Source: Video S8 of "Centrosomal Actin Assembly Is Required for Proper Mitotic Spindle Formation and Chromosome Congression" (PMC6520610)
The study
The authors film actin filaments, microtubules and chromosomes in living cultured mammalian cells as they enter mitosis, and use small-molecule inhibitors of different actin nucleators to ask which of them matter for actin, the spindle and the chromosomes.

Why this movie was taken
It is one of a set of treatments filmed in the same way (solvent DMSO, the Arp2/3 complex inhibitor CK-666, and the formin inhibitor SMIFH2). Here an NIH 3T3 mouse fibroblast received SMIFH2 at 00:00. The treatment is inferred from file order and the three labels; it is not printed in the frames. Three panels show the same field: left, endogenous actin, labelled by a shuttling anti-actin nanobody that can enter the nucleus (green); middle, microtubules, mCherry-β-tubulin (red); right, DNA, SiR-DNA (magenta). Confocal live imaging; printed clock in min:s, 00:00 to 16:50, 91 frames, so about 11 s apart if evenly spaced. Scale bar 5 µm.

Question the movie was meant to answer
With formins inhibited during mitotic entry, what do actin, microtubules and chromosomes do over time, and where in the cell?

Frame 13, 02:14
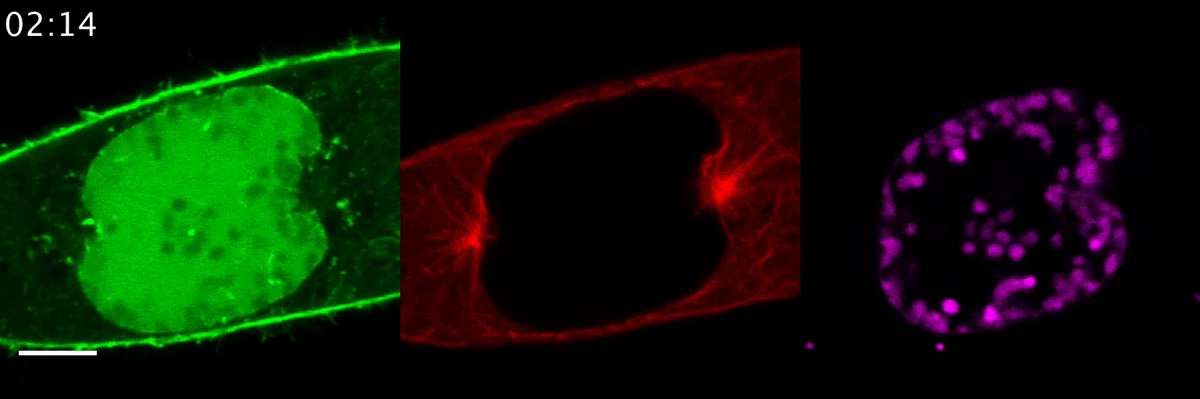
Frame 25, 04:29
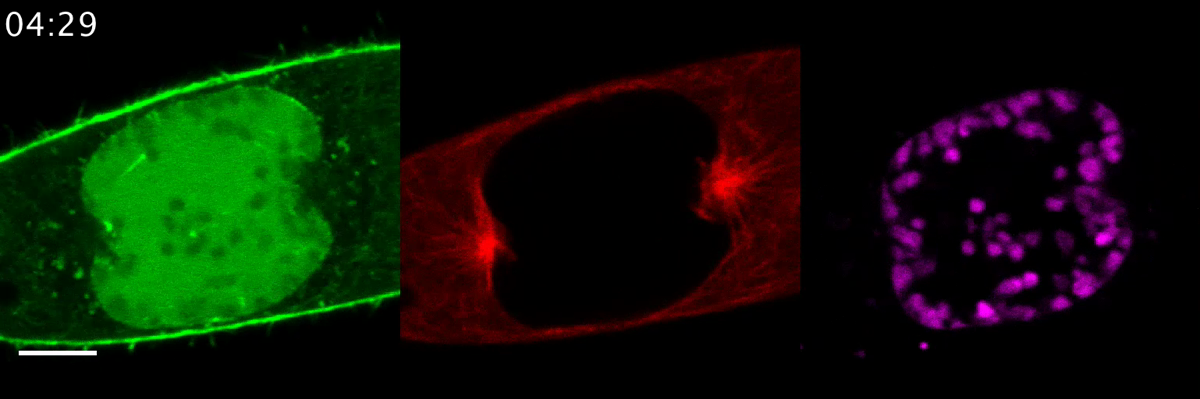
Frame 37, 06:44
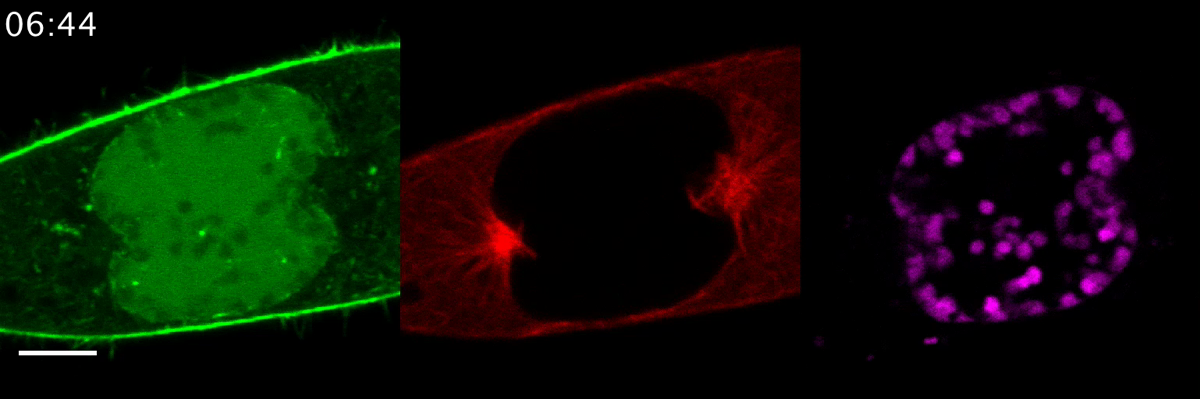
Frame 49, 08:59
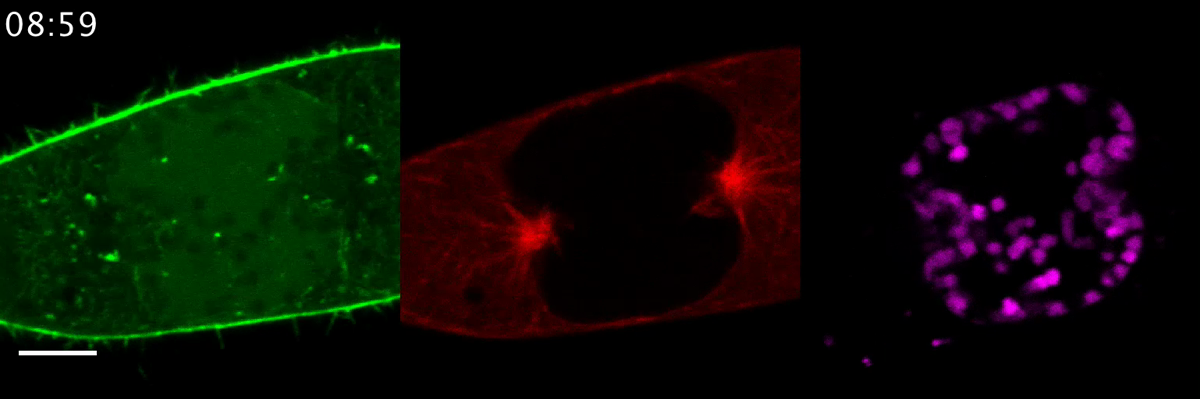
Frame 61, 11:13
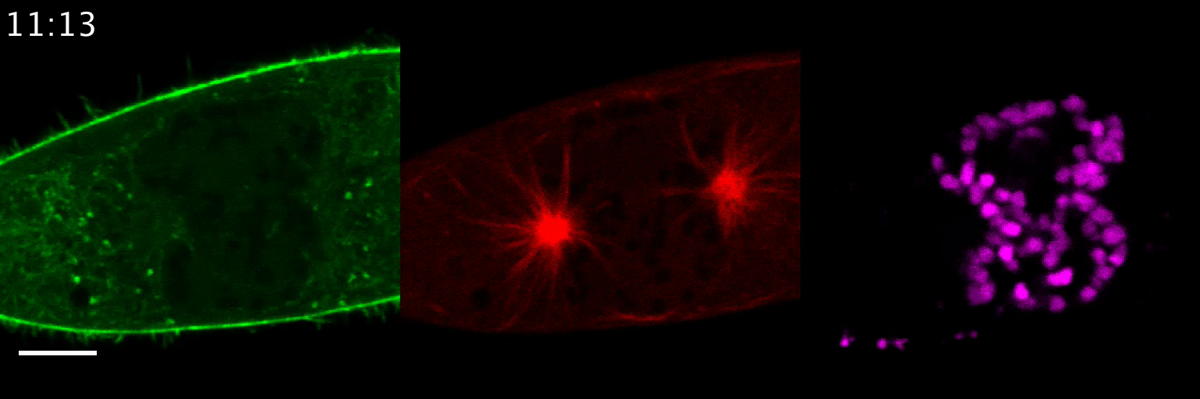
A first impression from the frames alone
Prophase nucleus is compressed in a graded way, carrying an actin spot with interior chromosomes before tubulin enters. The notes say chromosomes away from the notch barely move, but the central actin spot and the chromosomes around it move too. My rough contact-sheet readings from about 04:29 to 08:59 give about 3 µm of inward travel at the advancing centrosome, about 1.5 µm at the central spot and its neighbouring chromosome, and about 0.5 µm at the far edge. Before about 03:44 the spot had drifted slightly the other way, as did the far nuclear edge, so that early part may be whole-nucleus or stage drift. The later graded shift is not simple drift. It suggests that one aster strains the nuclear interior as a connected material while the envelope still excludes tubulin, and that the spot is held in that material. The strain begins at about the time the nuclear nanobody starts to dim, so force might help weaken the barrier; that link is a guess.

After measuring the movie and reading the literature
Centrosome dents prophase nucleus, shifting chromosomes and actin spot
In one filmed cell, as a centrosome moved into a dent in a nucleus that still kept tubulin out, chromosomes at the dent moved most, those mid-nucleus with their actin speck about half as far, and those on the far side little, though part of this was the lower nucleus sliding as a whole.

The test that would settle the mechanism, cutting the microtubules or blocking dynein and watching for recoil, cannot be run on these files, and the interior gradient rests on one cell.

When a mammalian cell enters mitosis, its centrosomes can press into the nucleus before the envelope opens. In this SMIFH2-treated fibroblast the left centrosome advances 2.8 µm between frames 25 and 49, while tubulin is kept out until about frame 46. The first reader's rough numbers hold. Chromosomes lining the notch travel 2.74 µm, the central group 1.59 µm, and those near the far side 0.55 µm. The actin spot moves 1.6 µm, staying within 0.2 µm of 5 of 7 neighbouring chromosomes and following even the cluster's small steps (detrended correlation 0.92).

Is it strain or motion of the nucleus? Both. Distances between chromosome groups do not change with drift or rotation, and they shorten: notch to centre 6.0 to 4.3 µm, centre to far side 6.9 to 6.2 µm, while top to bottom does not shrink. But the lower half also slid as a body, 1.85 µm at the bottom against 0.59 µm at the top, reversing an earlier slide. The upper half alone shows no gradient. More than 4 µm from the notch, shear dominates and the axial gradient survives only in the central band. So the compression is graded along one band, not through the whole nucleus. A slide and turn plus a dent decaying over a few µm fits best.

The timing guess fails. Notch and centre were already approaching before frame 24, and nanobody was falling from frame 1. It falls too in DMSO and CK-666 nuclei without an advancing aster in plane.

A cell filmed without inhibitor (Video S2) shows deep dents by both asters while nanobody remains nuclear, so dents are not peculiar to SMIFH2; effects of the drug on the gradient are untested. The same tracker finds no axial gradient in the DMSO and CK-666 movies, but these are not matched controls.

The paper's text, methods and Figure 3 do not mention this. Centrosome-driven prophase invagination is established; the nearest paper opened, PMC10338514, treats the envelope outline. What remains is the displacement profile inside one prophase nucleus with an actin speck as marker: a modest addition. Whether the interior is a connected solid or chromosomes carried by displaced nucleoplasm cannot be told here.

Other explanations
1. Whole-nucleus translation or rotation. For: translation explains 63% and rigid motion 68% of squared displacement; the lower half slid the other way earlier. Against: notch-right distance shortens 2.4 µm, impossible for rigid motion. Alone 5%; as a large added part, near certain.
2. Cell rounding or cytoplasmic flow moves the left side inward while the right is held. For: the left end of the cell retracts later. Against: by eye most of that is after frame 49 (not measured; vacuole tracking failed), and the largest motion is at the aster. 10%.
3. Condensation-driven inward shrinkage (PMC10338514). For: area falls about 10%. Against: upper-bottom distance did not shrink. 5%.
4. Focal-plane change. Against: by eye the same chromosome cross-sections persist. May affect the area. 5%.
5. Force speeds barrier loss. Nanobody loss is under way at frame 1 and accelerates smoothly; it also occurs in DMSO and CK-666 nuclei without an advancing in-plane aster. Unsupported as a requirement; a contribution is untested.

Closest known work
Nearest: PMC10338514 (opened, selected passages): wide, deep, irreversible prophase invaginations at two poles of HeLa nuclei, attributed to centrosome pressure and leading to envelope breakdown. Same: centrosome dents. Differs: it analyses the envelope contour; no interior displacement profile in the passages read. What is left as new: that profile in one NIH 3T3 cell, with an actin speck as marker.
PMC10791920 (opened): centrosome-nucleus axis and dynein on the envelope in prophase; cites centrosome-mediated invaginations (Georgatos 1997, Beaudouin 2002, Salina 2002, Turgay 2014; originals not opened, so they may already show chromosome movement).
PMC7028370 (opened): summarises microtubule tearing of somatic envelopes and early weakening with large complexes still excluded.
PMC4490570 (opened): fission yeast; chromatin flows or bears stress under microtubule force.
PMC13434721 (opened): prophase envelope tension; membrane displacement.
PMC10214854 (opened): nuclear F-actin patches near condensing chromosomes in zebrafish; not under a dent.
PMC7262599 (opened): prophase perinuclear actin.
PMC10786458, PMC9424315 (search only): intranuclear displacement maps; cytoplasmic forces moving nuclear condensates.

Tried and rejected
Uniform translation, rigid and affine fits: worse than rigid-plus-decay. Gradient in the upper half: absent. Gradient beyond 4 µm: absent over all chromosomes, present in the central band. Spot as noise: unlikely, clear in most sampled frames, marginal near frames 21-23. A neighbour comparison in a check used a wrong index and was redone in a check. Cytoplasm registration jumped and was not used; vacuole tracking failed. Onset of nanobody loss with the strain: rejected. CK-666: no fall of displacement with distance from the lower centrosome (rho +0.30, p=0.06). S2 chromosomes were not tracked: no DNA channel, 30 s frames.

